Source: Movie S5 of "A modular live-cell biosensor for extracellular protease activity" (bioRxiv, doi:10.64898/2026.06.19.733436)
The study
The authors build a genetically encoded sensor (eNRGies) that spans the plasma membrane and is meant to report cutting by proteases outside the cell. It carries mEGFP on its extracellular end, a swappable protease cleavage site, a neuregulin-based transmembrane core and the red protein FusionRed (FR) on its intracellular end.

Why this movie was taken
It is part of the basic characterisation of the sensor in cultured human HEK293T cells. Recombinant TEV protease (TEVp) is added to the medium at time 0. Top row: control sensor without a cleavage site, given PBS (left) or 20 U TEVp (right); the grey area between is empty. Bottom row, left to right: sensor with a TEV site, given PBS, 5, 10 or 20 U TEVp. Each block shows an overlay (mEGFP cyan, FR magenta), then mEGFP alone and FR alone in grey. Spinning-disk confocal; the printed clock runs from -10 to 98 min, about 2 min per frame. Scale bars 10 µm.

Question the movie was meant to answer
Does the distribution or brightness of each fluorescent end of the sensor change over time after TEVp is added, and does this depend on the dose and on the cleavage site?

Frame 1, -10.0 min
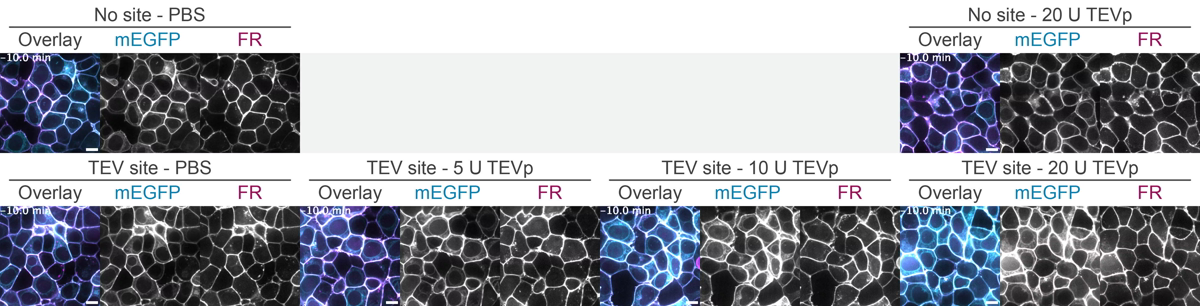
These HEK293T cells form a packed sheet and carry a sensor that spans the plasma membrane, with mEGFP facing the medium and FusionRed (FR) facing the cytoplasm. Newly made sensor should travel through the ER and Golgi to the surface, where the neuregulin-based core holds both fluorophores together. TEVp recognises a short sequence that is rare in human proteins, and it should not readily cross membranes. Added to the medium, it should therefore cut only surface sensor that carries the site. The freed mEGFP could then diffuse away. FR may not stay behind: native neuregulin-1 can be cut within the membrane by γ-secretase, which lets its intracellular part reach the nucleus (PMC11502234). The readout could thus be loss of border mEGFP, release of FR inward, or both. The no-site sensor tests whether TEVp has other effects, and PBS controls for bleaching and normal turnover.

Ten minutes before addition, the sensor looks intact and delivered to the surface: mEGFP and FR trace the same cell borders in all six conditions. Many cells also hold mEGFP around the nucleus and in the cytoplasm, clearest in the TEV-site 20 U cells. This is probably sensor still in the secretory pathway, shielded from TEVp; it is fainter in FR, perhaps because FR matures more slowly. Starting mEGFP is stronger in the 10 and 20 U TEV-site cells, so each field is best judged against its own baseline.

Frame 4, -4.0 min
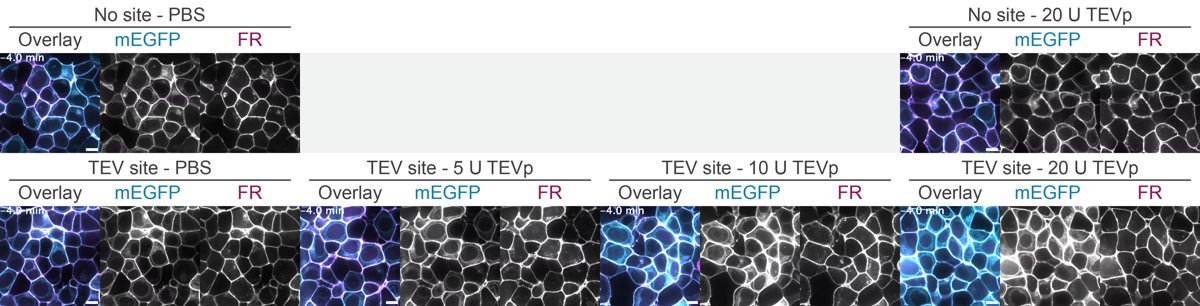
The sensor stays intact at the surface over these six minutes. In all six conditions mEGFP and FR still mark the same cell borders, with no consistent loss of one relative to the other. With no TEVp yet present, this suggests that the HEK293T cells' own proteases are not cutting the TEV-site sensor fast enough to show here, and that bleaching is slight. A steady surface level can still hide turnover, if delivery of new sensor balances endocytosis.

The cells themselves remain active: neighbours keep their contacts while borders shift slightly, and small bright spots near the nuclei in the no-site PBS cells persist with small changes in shape and position. These are probably Golgi or endosomes carrying sensor. In the TEV-site PBS cells, one bright cluster of contacts dims somewhat in both mEGFP and FR. Cutting would remove mEGFP alone, so membrane movement or a small focus change is more likely.

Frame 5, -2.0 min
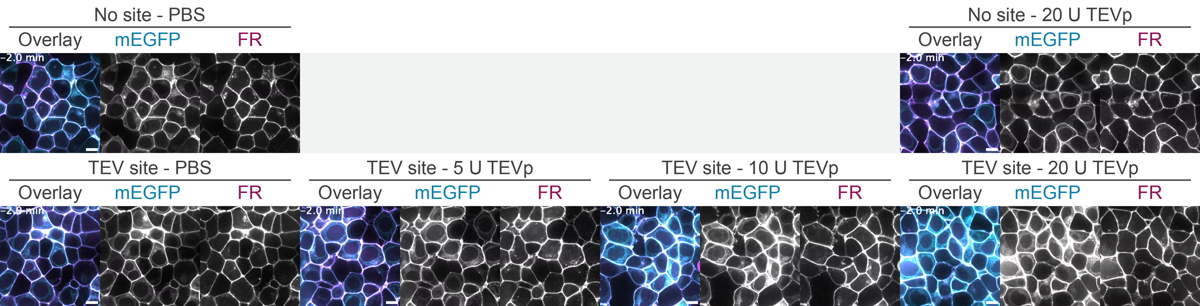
The sensor is still intact and at steady state two minutes before TEVp. In all six conditions mEGFP and FR keep marking the same cell borders, with no loss of one relative to the other, so this is a stable baseline for each field.

The 5 U TEV-site cells show where the internal sensor sits. In several cells mEGFP forms a thin ring around the nucleus and a haze in the cytoplasm. The nuclear envelope is continuous with the ER, so this supports the earlier guess that much of the internal pool is newly made sensor in the ER. There its mEGFP end faces the lumen, and TEVp in the medium should not reach it. Neighbouring cells differ widely in brightness, probably because they express different amounts of sensor. If TEVp cuts only at the surface, mEGFP should fade at the borders while these rings persist, at least at first.

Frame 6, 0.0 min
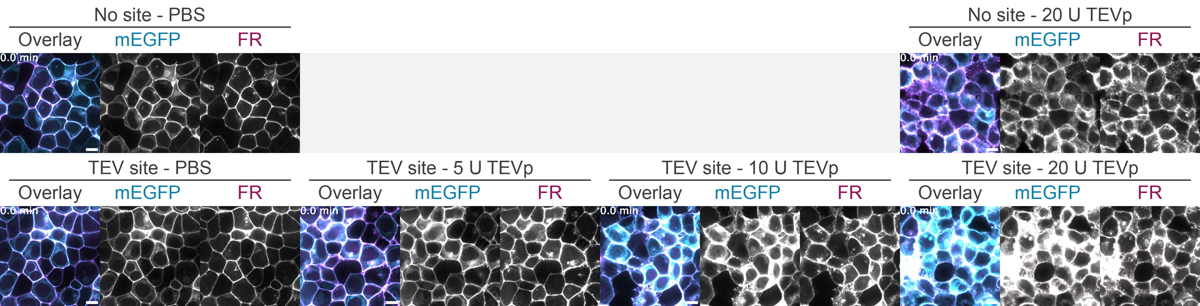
Adding TEVp disturbs the cells before there is any clear sign of cutting. In both 20 U conditions, with and without the TEV site, straight cell borders turn broad and ruffled, many cell outlines look smaller and rounder, and patches of textured membrane appear across cells. The 10 U cells change more mildly, the 5 U cells little, and both PBS fields keep crisp borders. Because no-site cells respond too, cutting of the sensor cannot be the cause.

Something delivered with the enzyme is the likelier trigger. TEVp stocks often contain glycerol, so a larger dose could draw water out of the cells and wrinkle their membranes; I am guessing here, and a focus shift during addition could contribute.

In the 20 U cells mEGFP and FR both look brighter, probably because more membrane or denser cytoplasm lies in the optical section. mEGFP is not selectively lost anywhere, so most sensor still appears intact, though early cutting could be masked.

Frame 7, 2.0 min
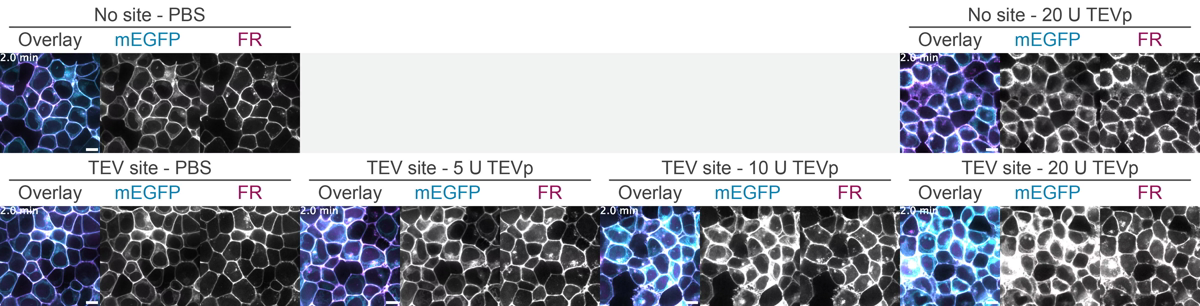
The 20 U cells have begun to recover from the disturbance, with or without the TEV site, but they are only partway back. Ruffled borders straighten and most of the textured membrane leaves the optical section, yet many outlines are still small and rounded with thickened contacts, and the no-site 20 U field keeps more than half of its extra brightness. The milder change in the 10 U cells also eases, and both PBS fields stay steady.

This fits reversible osmotic shrinkage better than lasting damage. If glycerol came in with the enzyme, mixing would dilute a concentrated local dose, and glycerol entering the cells would let water follow and slowly restore their volume. This remains a guess, and refocusing could contribute.

In the TEV-site 20 U cells, mEGFP falls back from its brief peak but still outlines the borders strongly. No-site cells also lose some of their extra haze, so this fall cannot be credited to cutting. Most surface sensor probably still carries mEGFP, although saturation in the brightest cells could hide a small loss.

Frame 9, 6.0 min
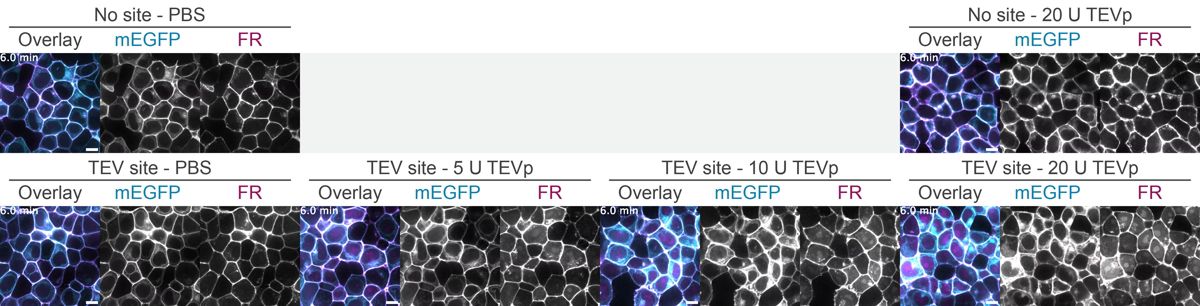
The TEV-site sensor is now being cut, and its FR end is leaving the membrane for the nucleus. At 5, 10 and 20 U, FR appears in nuclei by 4 min and more strongly by 6 min, while border FR falls about a tenth to a fifth below its starting level. No-site cells with 20 U and both PBS fields keep dark nuclei, so this needs both enzyme and site. The initial disturbance cannot explain it: no-site cells shared it, and at 6 min, still partly swollen with signal from it, their borders remain brighter than at the start.

Border mEGFP drops relative to FR at 20 U but not in no-site cells, an early sign that the outer end is being shed. At 5 and 10 U the mEGFP loss is still too small to separate from the recovery.

In neuregulin-1, γ-secretase can cut within the membrane and free an intracellular fragment that enters the nucleus (PMC11502234). The sensor's core probably does the same: in the study's Movie S6, γ-secretase inhibitors keep FR at the borders while mEGFP is still lost from them. Two cuts and nuclear entry thus take only minutes.

Much FR still marks the borders, so release is incomplete. In the 20 U cells mEGFP persists around the nuclei, fitting a sheltered ER pool.

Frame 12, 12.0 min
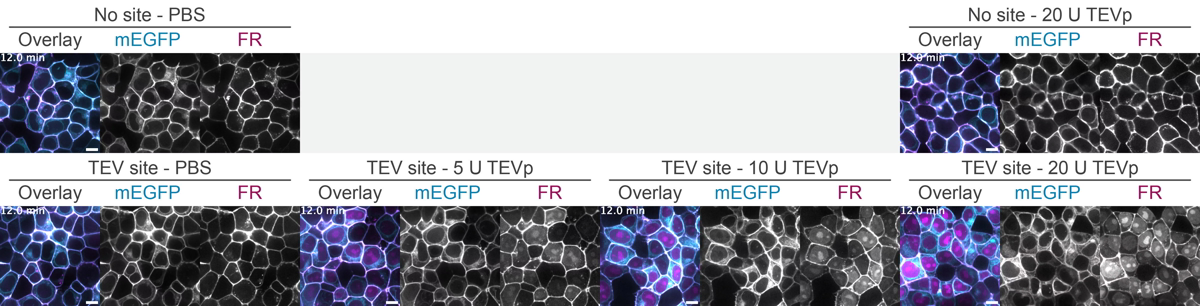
The cut sensor keeps feeding FR into the nuclei, where it now collects in compact bodies. From 6 to 12 min the nuclei brighten steadily at all three TEVp doses, in most cells at 20 U and in fewer at lower doses, and one or a few brighter spots stand out inside many of them. These are probably nucleoli, though no nucleolar marker confirms this.

Nuclear import probably relies on a nuclear localisation signal (NLS) built into the optimised sensor. In the study's Movie S2 the first version, without an added NLS, leaves FR mostly spread through the cell after TEVp, whereas an internal NLS gives the filled nuclei and bright bodies seen here. Such basic sequences might also bind nucleolar RNA, as clusters of basic residues help ribosomal protein L22 to do (PMC2668802).

In the 20 U cells, mEGFP thins along the borders and FR fades there too, as expected if TEVp frees the outer end and a second cut then releases the inner one. mEGFP persists around the nuclei, which stay dark for it, so the two ends have clearly separated. At 5 and 10 U the borders keep more of both, so much surface sensor remains uncut or is being replaced. No-site 20 U and PBS cells still have dark nuclei.

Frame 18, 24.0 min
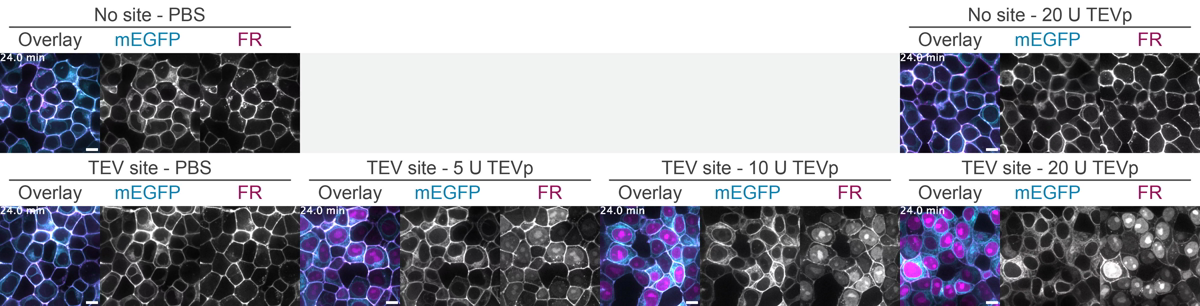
In the 20 U TEV-site cells, most of the visible surface sensor has now been cut, and its FR end has moved from membrane to nucleus. From 12 to 24 min, FR gradually fades from their borders while their nuclei and the probable nucleoli inside them brighten. Import and binding there probably outpace export and breakdown of the fragment.

mEGFP also thins along these borders, leaving mainly a cytoplasmic network and sharp rings around the nuclei. Its survival supports an ER pool that TEVp cannot reach. This pool could keep supplying sensor to the surface, where it would be cut on arrival.

At 10 U the nuclei gain FR and the borders lose some; at 5 U the nuclei brighten less and many borders keep both ends. The order fits faster cutting with more TEVp, although starting expression still confounds brightness. PBS and no-site 20 U cells keep both ends at their borders and dark nuclei, so bleaching or normal turnover cannot explain the separation.

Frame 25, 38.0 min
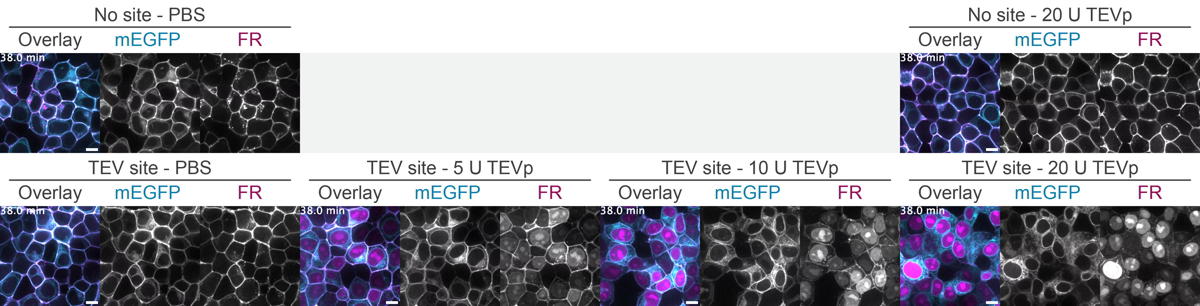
The 20 U TEV-site cells are running out of surface sensor to cut, while the lower doses are still working through theirs. At 20 U, FR fades further from the borders until little outlines the cells, and the nuclei change less than before; saturation in the brightest could hide further gain. mEGFP persists as nuclear rings and a cytoplasmic network, fitting a sheltered ER pool. Any sensor it delivers to the surface is probably cut soon after arrival.

At 10 U, FR keeps fading from borders while nuclei and probable nucleoli stay bright. At 5 U many borders keep both ends, though they are thinning too. No-site 20 U and PBS cells keep dark nuclei.

One 20 U cell enters mitosis. Its faint nuclear FR spreads through the whole cell between about 24 and 28 min, as expected when the nuclear envelope loses its barrier and soluble fragment escapes. Around 30 min, mEGFP-bearing membrane breaks into the formerly smooth, dark nuclear area, and by 38 min the cell has rounded around a compact, irregular zone that excludes these membranes. This zone probably holds the condensed chromosomes and spindle, although there is no DNA marker. The loss of nuclear FR here comes from mitosis, not from less cutting.

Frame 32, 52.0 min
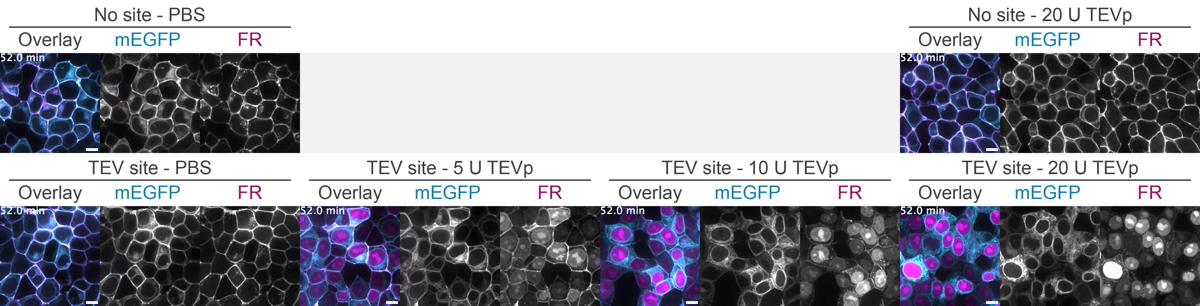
The cut sensor approaches a plateau at 20 U, where the surface supply is nearly spent, while the lower doses continue more slowly. From 38 to 52 min the 20 U nuclei stay filled with FR, their probable nucleoli still bright, and little FR remains at the borders. Import, export and breakdown of the fragment may now be close to balance, though the brightest nuclei are saturated. Their mEGFP rings persist, fitting the sheltered ER pool. At 10 U, border FR thins a little further and the nuclear bodies stand out more. At 5 U, many borders still carry both ends beside FR-filled nuclei.

Both PBS fields and the no-site 20 U cells keep dark nuclei. In no-site PBS cells, small spots near the nuclei shift position and hold more FR than mEGFP. I now favour endosomes or lysosomes over Golgi for these: mEGFP is dimmed by acid, while FR tolerates it better. Normal turnover can therefore separate the two signals in vesicles, but it does not send FR to the nucleus.

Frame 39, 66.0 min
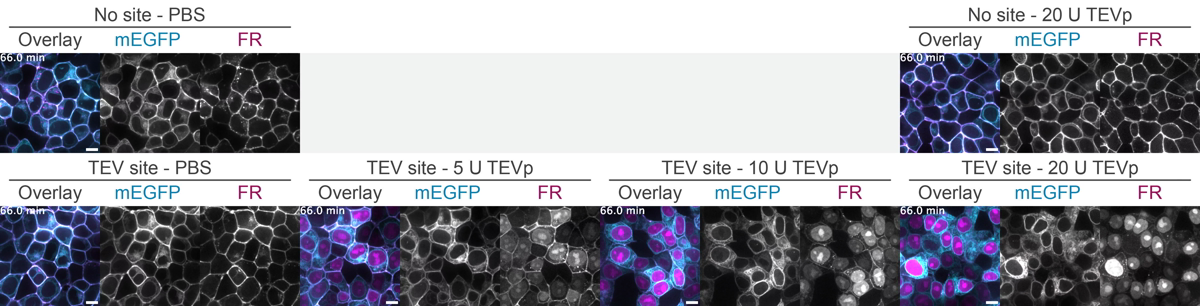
The sensor system changes only slowly at every dose, and the doses still differ. From 52 to 66 min the 20 U nuclei and their probable nucleoli hold most of their FR, with almost none left at the borders, so any cutting of newly delivered sensor is probably nearly balanced by loss of the fragment. The brightest nucleus is no longer evenly saturated and begins to show internal structure, so its FR has started to fall. At 5 U, many borders keep both ends beside FR-filled nuclei and change little. Slow cutting matched by fresh delivery could hold that level, or TEVp may be losing activity; the frames cannot separate these.

At 20 U, the mEGFP rings and network have persisted for over an hour. Sensor in the ER would normally move on in that time, so ongoing synthesis probably refills this pool, or part of it is retained there.

The mitotic 20 U cell is still rounded at 66 min around a dark central zone without mEGFP membranes, and FR fills the cell with no nucleus marked out. It has not yet divided, so it is probably still held before anaphase. Both PBS fields and no-site 20 U cells keep dark nuclei.

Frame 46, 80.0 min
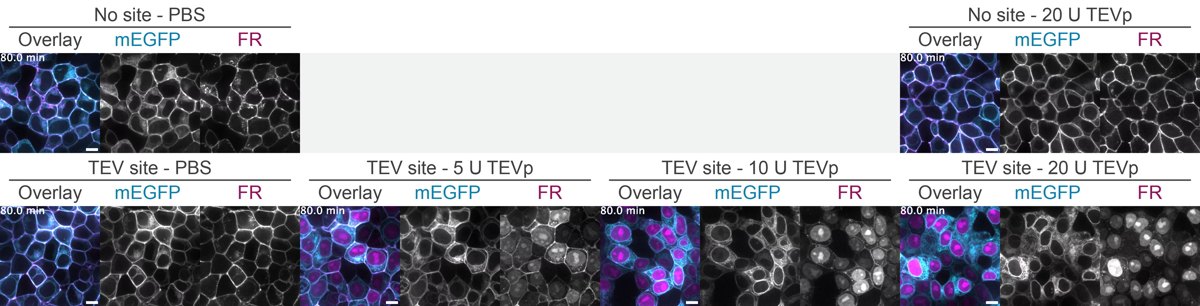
The cut sensor changes slowly, and at 20 U the nuclear FR pool is gradually shrinking. Between 66 and 80 min most 20 U nuclei lose roughly 6% of their FR, and the brightest nucleus continues to lose saturation, so that a brighter body stands out from its nucleoplasm. With little FR left at the borders to replace it, export and breakdown of the fragment may slightly outpace import, while the probable nucleoli hold on to theirs. Bleaching can explain part or all of the loss in this interval, because border FR in the controls falls by a similar 4-7%.

mEGFP rings and cytoplasmic networks persist at 20 U. The mitotic cell now moves beyond its rounded stage: from about 76 min its dark central zone stretches and breaks up, the cell elongates, and mEGFP-bearing membranes spread back through it. This is probably chromosome separation, or anaphase, followed by return of the ER. At 10 U the nuclei change little, and at 5 U many borders keep both ends beside FR-filled nuclei.

No-site 20 U cells shift their contacts and draw together at one junction, yet keep both ends at their borders and dark nuclei. Ordinary cell movement therefore does not release FR. Both PBS fields also keep dark nuclei.

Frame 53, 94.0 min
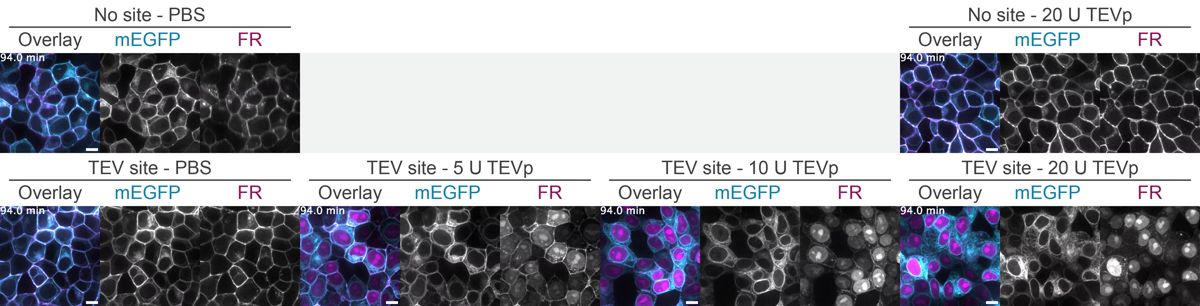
A mitotic cell divides at 20 U, while the cut sensor changes little more than an hour and a half after TEVp. By 82-84 min the elongated cell pinches in the middle, and from about 84-88 min a thin FR-bearing border separates two rounded daughters. Both are filled with a coarse mEGFP network, probably ER, and neither yet shows a clear FR-filled nucleus. TEVp exposure and loss of the surface sensor therefore did not stop this cell from dividing, and FR on the new border suggests that some membrane-bound sensor or FR stub remains.

At 5 U, many borders still carry both ends, though more faintly than at the start. At 10 U, nuclei and probable nucleoli keep FR with little at the borders. The 20 U nuclei also keep FR, but it goes on falling slowly, by about 5% from 80 to 94 min, and the brightest nucleus dims further. Loss of the fragment may slightly exceed its supply, though bleaching could contribute. mEGFP rings persist around many 20 U nuclei, fitting the sheltered ER pool.

Both PBS fields and the no-site 20 U cells keep dark nuclei. TEV-site PBS cells briefly lose mEGFP relative to FR at 84 min but regain it by 86 min, too fast for cutting and resupply, so an imaging fluctuation is likelier. Lasting FR relocation still requires both TEVp and its site.

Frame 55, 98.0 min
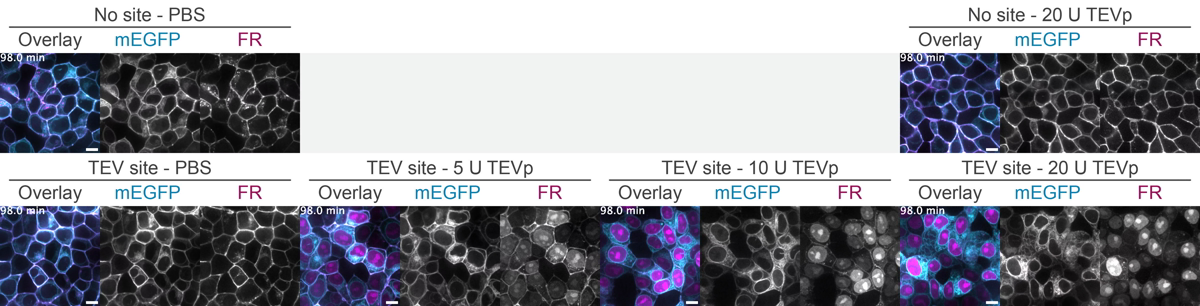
The cut sensor ends the movie still ordered by dose. From 94 to 98 min, nuclei and probable nucleoli keep FR at all three TEVp doses. Many 5 U borders still carry both ends, weaker than at the start, while 20 U borders carry almost no FR and the internal mEGFP network persists. The brightest 20 U nucleus dims slightly further, continuing the slow decline of the nuclear pool. The two daughters of the mitotic 20 U cell stay apart, with an FR-marked border between them and a coarse mEGFP network in each, but no clear FR-filled nuclei yet.

In no-site PBS cells, border FR is faint at 94 min but sharp again by 96 min, with mEGFP steady. New sensor would bring both ends, so a brief focus or illumination change in the FR channel is likelier. The returning FR also shows vesicles with little matching mEGFP, fitting acidic endosomes or lysosomes.

Both PBS fields and no-site 20 U cells keep dark nuclei, so relocation needs enzyme and site. Border loss follows dose, though unequal expression confounds nuclear brightness. This movie does not show the second, intramembrane cut, but γ-secretase inhibitors keep FR at the borders in the study's Movie S6, which supports it.

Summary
HEK293T cells carry the sensor across the plasma membrane, and from -10 to -2 min mEGFP and FR mark the same borders in every field. Adding TEVp at 0 min ruffles and shrinks the 20 U cells, with or without the site; they are about halfway back by 2 min and recover over about 10-12 min. In TEV-site cells, TEVp meanwhile cuts the surface sensor: by 4-6 min FR enters nuclei and starts to leave the borders, and border mEGFP drops relative to FR at 20 U. The cut probably frees mEGFP into the medium and allows a second, intramembrane cut by γ-secretase, which releases FR inward. Through 24 min FR builds up in nuclei and probable nucleoli as border FR declines. By 38-52 min the 20 U borders are nearly empty of FR, while mEGFP persists in a probable ER pool. From about 38 to 98 min nuclear FR at 20 U falls slowly, by about a fifth, partly perhaps through bleaching. At 5 U many borders keep both ends, weaker than at the start. One 20 U cell enters mitosis at about 24-30 min, spilling its nuclear FR, and has divided by about 84-88 min. Both PBS fields and the no-site 20 U cells keep FR at borders and out of nuclei.

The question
Yes: after TEVp, border mEGFP fades and FR moves from membrane to nucleus, and this lasting change needs both enzyme and site. The movie answers that part clearly: compare -10 min with 6, 24 and 66 min in TEV-site cells, against TEV-site PBS and no-site 20 U.

Dose dependence is largely supported for the borders. Border FR falls to half its starting level at about 17 min with 20 U, 21 min with 10 U and 40 min with 5 U, while control borders keep about 70% at 98 min. But starting expression differs, each condition has one field, and nuclear brightness is a poorer guide because the brightest nucleus saturates and more sensor at the start gives more FR to release. The site-independent change at 0 min should not be read as cutting. The second cut is not shown here, but in the study's Movie S6 DAPT or Compound E keeps FR at the borders while mEGFP is lost from them.

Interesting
1. FR concentrates in compact nuclear bodies, clear by 12 min. These are probably nucleoli. Import probably depends on an added nuclear localisation signal, since in Movie S2 the version without one leaves FR mostly spread through the cell; whether that basic signal also causes nucleolar binding is a guess. Nuclear signal would then reflect retention as well as cutting. Test with a nucleolar marker and a different nuclear localisation signal.

2. mEGFP persists around nuclei and in a cytoplasmic network through 98 min at 20 U. An ER pool sheltered from TEVp could resupply the surface, or be partly retained. In Movie S7, both ends return to the borders over hours after TEVp is washed out, so resupply does occur. ER location is likely; this pool's share of the resupply is unknown. Test with an ER marker and with cycloheximide during washout.

3. The 20 U cells ruffle and shrink at 0 min even without the site, recovering over about 10-12 min; 10 U cells do so less and 5 U cells least. Osmotic shrinkage from glycerol in the enzyme stock is a moderate-confidence guess; focus may contribute. Test with enzyme-free storage buffer, dialysed or inactive TEVp, and volume imaging.

4. The mitotic 20 U cell loses its nuclear FR as its nuclear envelope opens, and its daughters show no clear FR-filled nuclei by 98 min. Mitosis can therefore mimic a lost response in single cells, so dividing cells should be scored separately. I am confident it divided; a DNA marker would time the stages.

